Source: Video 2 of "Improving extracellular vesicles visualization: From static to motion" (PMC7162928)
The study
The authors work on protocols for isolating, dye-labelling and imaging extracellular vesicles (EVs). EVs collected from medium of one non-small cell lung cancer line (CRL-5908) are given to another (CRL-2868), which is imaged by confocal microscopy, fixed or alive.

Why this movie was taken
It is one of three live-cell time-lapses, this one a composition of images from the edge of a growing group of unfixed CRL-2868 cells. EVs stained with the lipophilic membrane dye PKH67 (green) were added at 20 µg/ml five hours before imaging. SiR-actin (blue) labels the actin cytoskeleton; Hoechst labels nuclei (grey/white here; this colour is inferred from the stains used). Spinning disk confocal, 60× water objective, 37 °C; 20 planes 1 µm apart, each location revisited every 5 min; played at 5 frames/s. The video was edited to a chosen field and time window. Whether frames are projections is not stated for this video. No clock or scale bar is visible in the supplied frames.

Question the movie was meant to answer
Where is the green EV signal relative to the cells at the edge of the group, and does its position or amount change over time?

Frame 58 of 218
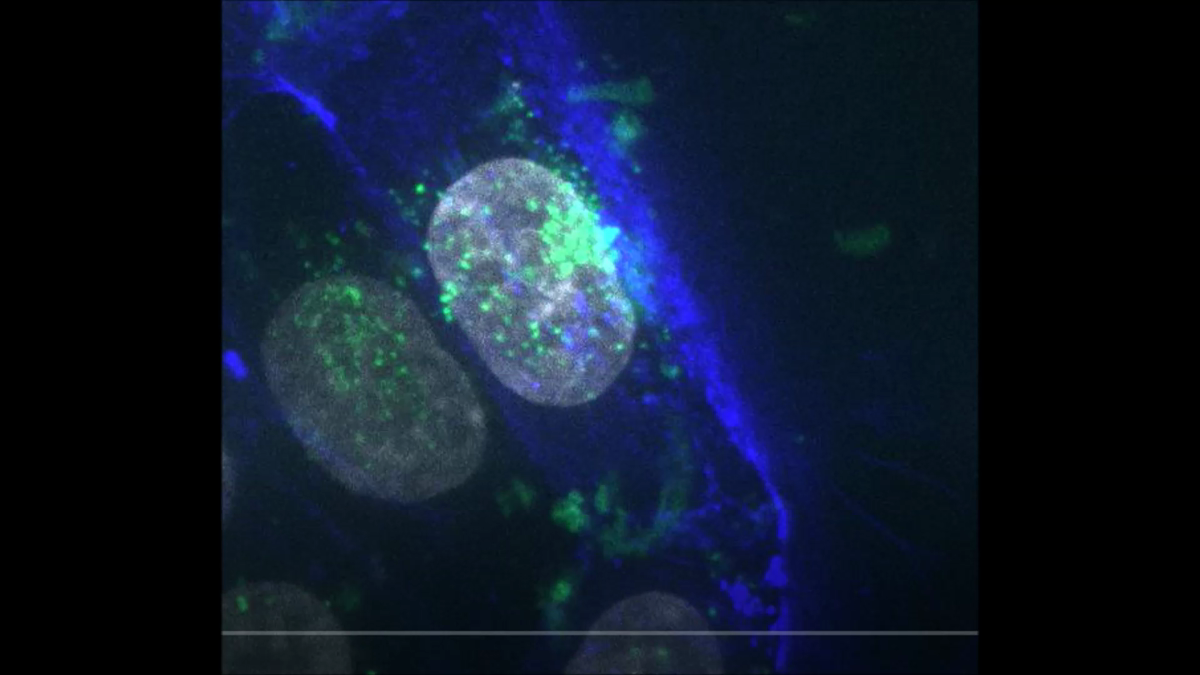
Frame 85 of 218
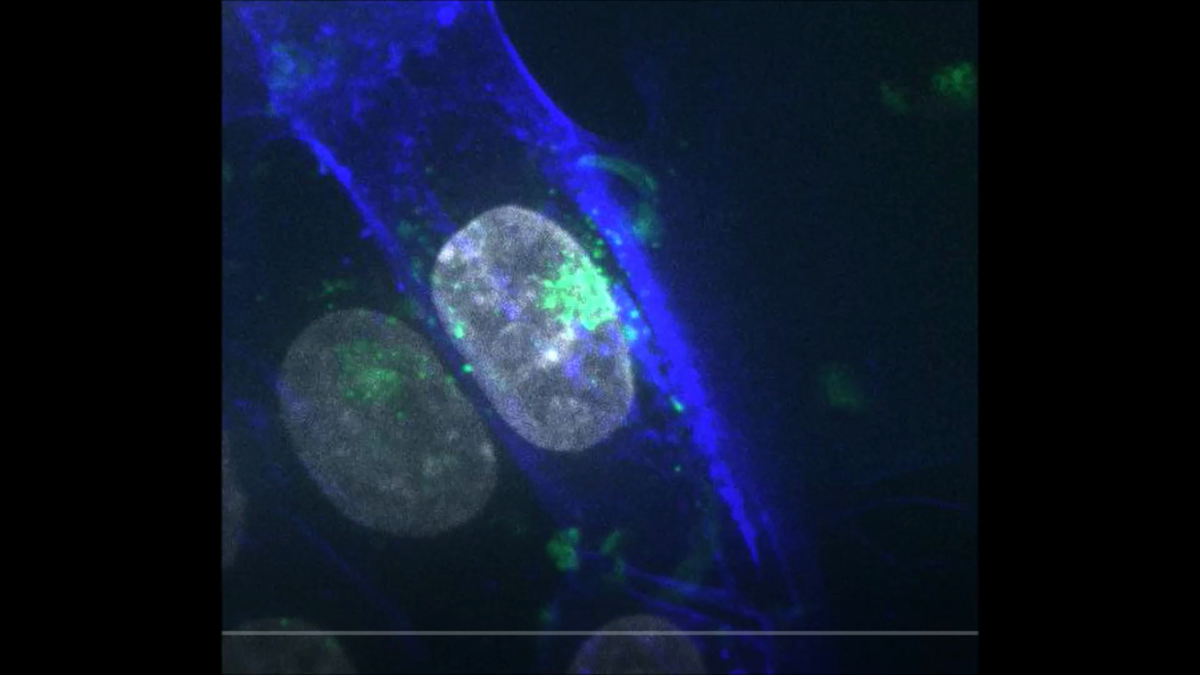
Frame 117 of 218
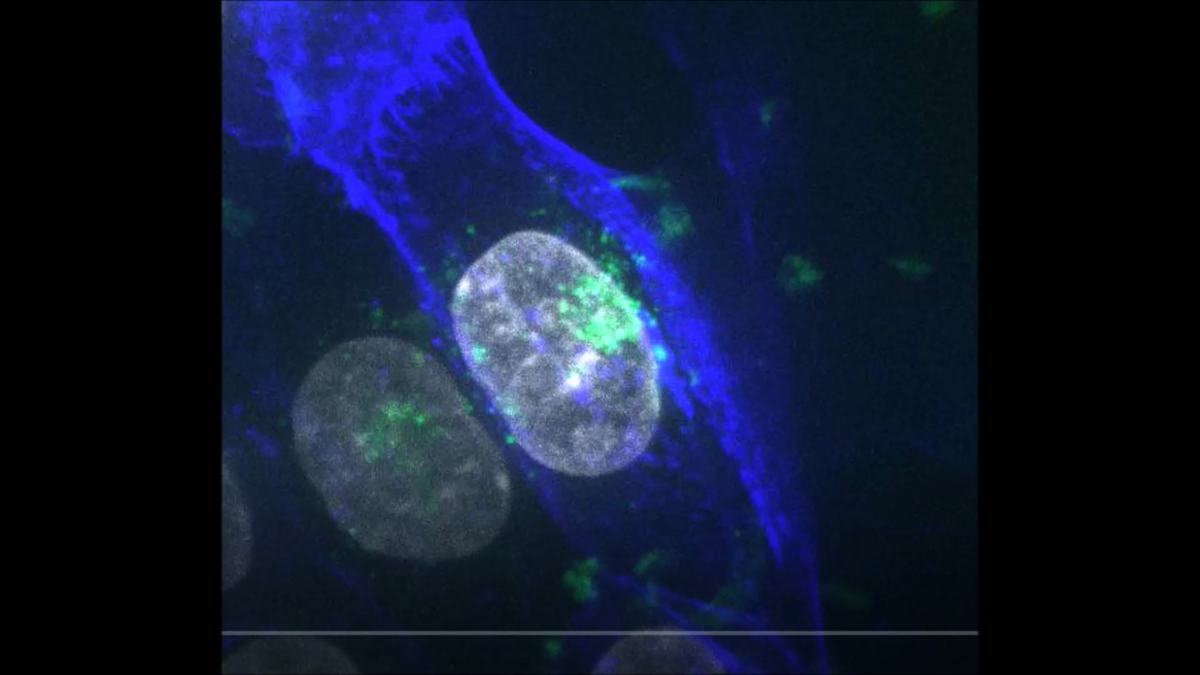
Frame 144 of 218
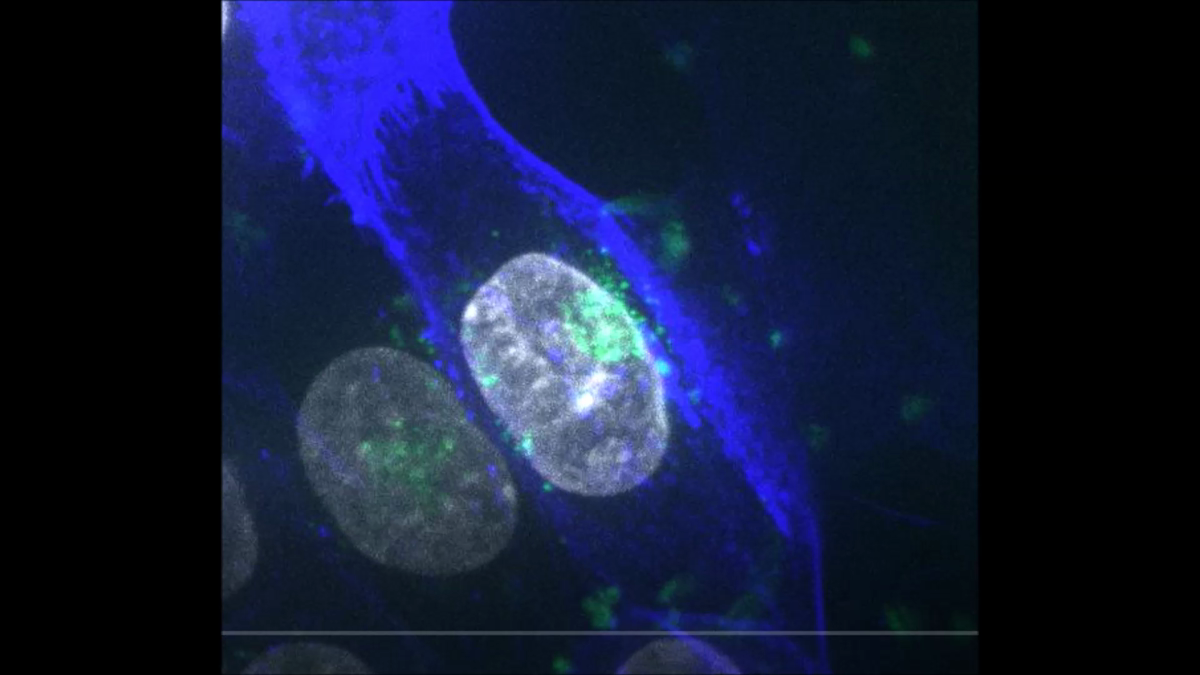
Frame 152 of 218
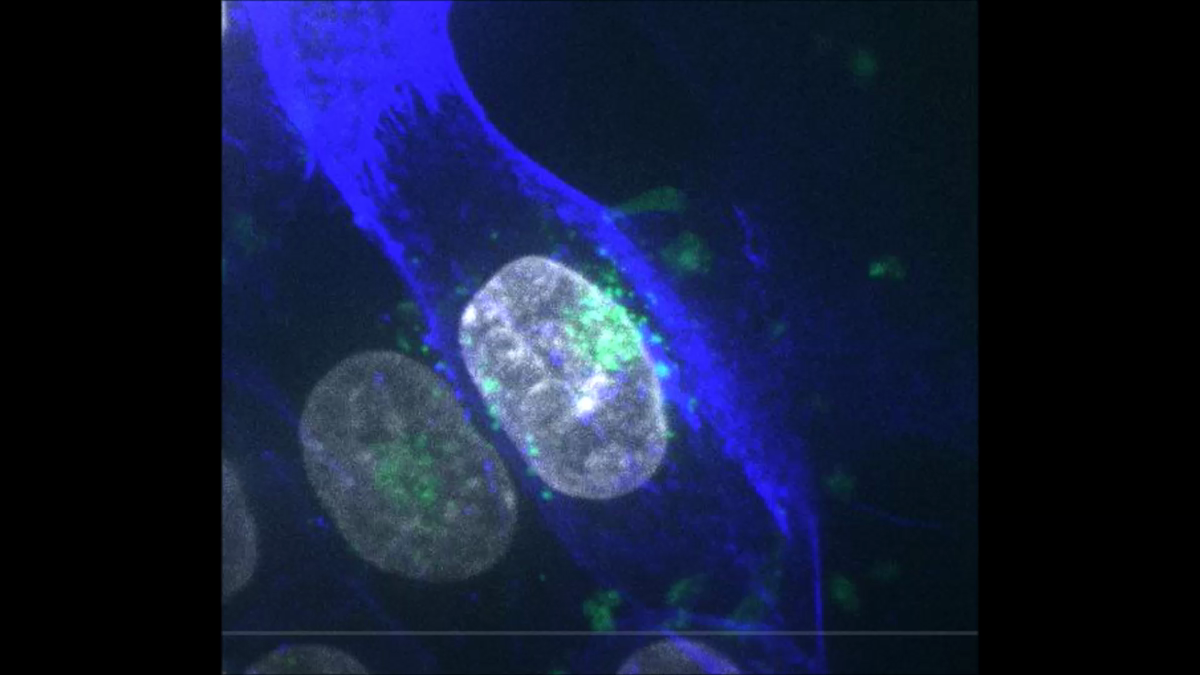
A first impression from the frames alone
A flexible PKH67-bearing strand of nearly constant width stays rooted at one border site and shows no clear SiR-actin along its free part. Frames: the strand points in many directions and appears as rod, arc, hook or short streak, yet returns to a base that keeps roughly the same place relative to the edge nucleus. Its extended length is roughly a third of the nuclear length. Its free part is mostly PKH67, and in frames 183-208 it lacks an obvious actin core. Established: filopodia and retraction fibres usually contain actin; primary cilia are actin-poor membrane extensions of a few micrometres, and lipophilic dyes can form elongated aggregates. Inference: an actin-poor cilium-like membrane or a stuck dye or EV fibre fits better than a filopodium. A dye fibre is the simplest reading.

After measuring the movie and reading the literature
Waving dye-bright strand tethered to a cell edge
In one movie, one dye-bright, bendable strand about a third of a nucleus long stays attached to one cell while its free end swings, with no detectable actin; it is more likely clumped labelled material stuck to the cell than a cell protrusion, but no available test settles this.

The decisive tests cannot be run: no dye-only control, cilium marker, tagged EV or raw stack is available. What is seen is one strand on one cell in one movie; what it is made of is untested.

The 218 frames hold 37 distinct images, and a cursor at frame 45 suggests a screen recording. From frame 39 on, a green strand is visible in 28 of 30 distinct images. Its longest forms are 71-83 px against a nucleus of 255-267 px, about 0.27-0.32. It appears as rod, arc, hook, streak or dot, and the compact forms are brighter, as end-on views would be.

Two parts of the first description fail. The root keeps its distance from the nucleus in 7 of 7 images from frame 68 (159-176 px), but moved 40-60 px before that. Width is even in some images and widens from 14 to 24 px in others, perhaps because the tip moves during the stack.

Lack of visible actin holds. In 6 of 6 images the free part's blue/green ratio is 0.23-0.28, within the 0.15-0.47 of nine floating green objects. The same method finds 13 of 13 thin actin features, with blue excess 17-80 against the strand's 8-11. A weaker core remains possible.

A stuck aggregate is favoured at about 65%. Video 1 has loose rods away from cells, one 0.33 nuclear lengths long, and the cell area in the main movie carries a second green band and clumps. But the counts limit this: rods are 2 of 21 free objects in Video 1 and 0 of 39 in the main movie's right field, each seen once. SEM of the unlabelled preparation shows round vesicles, not rods. And the edge cell body is 5-8.5 green units above background where actin fibres give about none, so I withdraw the argument that the membrane is unlabelled. A label-bearing cilium (about 20%) or membrane tether (about 10%) stays open; the single root and smooth bending suit a cilium, while its distance from the perinuclear cluster weakly opposes it.

The paper says of Video 2 only that EVs gather perinuclearly, and Figures 2-5 and the supplement show no such strand. The nearest paper opened, PMC5699187, shows that PKH67 labels non-EV contaminants that filtration does not remove; PMC12087298 shows PKH26-protein aggregates. Only the swinging, one-ended form is left as new. It is mainly a caution for this one movie: a green thread on a cell need not be an EV-bearing protrusion.

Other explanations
PRIMARY CILIUM carrying dye or EVs: about 0.2. For: single root stable in 7 of 7 images from frame 68, about 5-6 µm (inferred), smooth bending, no detectable actin in 6 of 6 images; possible weak membrane green. Against: loose rods of similar length in Video 1 (2 of 21 free objects); a second elongated band on the same cell area; root 94-148 px from the perinuclear green cluster in 7 images, weak because that cluster is only a presumed centrosome proxy; root moved before frame 68. Decisive test: tubulin/ARL13B stain, cannot be run.
ACTIN FILOPODIUM: about 0.03. Against: 0 of 6 images show blue beyond the floating-object range, while 13 of 13 thin actin features are detected.
RETRACTION FIBRE, MEMBRANE TETHER OR MIGRASOME STRAND: about 0.1. For: edge retracted while the root shifted (39-68); can be actin-poor; possible weak membrane green. Against: free end swings, not fixed to the substrate.
IMAGING ARTEFACT as the whole explanation: about 0.02. It changes shape independently of the nucleus across distinct images. The fan-shaped tip probably is an acquisition effect (inference).

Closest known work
Nearest opened: PMC5699187 (passages). PKH67 and related dyes bind protein and lipoprotein contaminants, transfer fluorescence to cells, and BSA-dye complexes are retained by 100 kDa filters. Same: PKH67, filter clean-up, non-EV label on cells. Differs: bulk uptake, no strand.
PMC12087298 (passages): PKH26 with protein-containing buffers forms jagged dye-protein aggregates seen in cell assays. Same: PKH-family aggregate. Differs: PKH26, particles similar in size to EVs, no micrometre-long strand.
Left as new: only the form, one micrometre-scale strand tethered at one end and swinging for many images.
Not opened (openings from search only): PMC7293335 (PKH changes EV size), PMC8476602 and PMC9438925 (cilia release EVs), PMC11473597 (migrasomes on retraction fibres). The filopodia-surfing paper cited by the source was not found in two searches. The search covers titles and abstracts, so a strand shown inside a figure elsewhere would be missed.

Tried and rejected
Automatic segmentation merged the strand with the neighbouring fuzzy body at 59, 87-105, 123, 143, 155, so those sizes were dropped for hand-traced paths; hand-tracing is subjective. Its nucleus tracking failed at 203-215 and was replaced. Fading does not discriminate: strand and puncta fade similarly. The cell-minus-void G-R test in a check (-2 to -8) was rejected, since the actin colour adds red; the replacement leaves weak membrane green possible. The whole-movie elongation screen mostly returned merged puncta and static clumps. The restricted free-object count found rods rare. Constant width and an always-fixed root were rejected as stated.

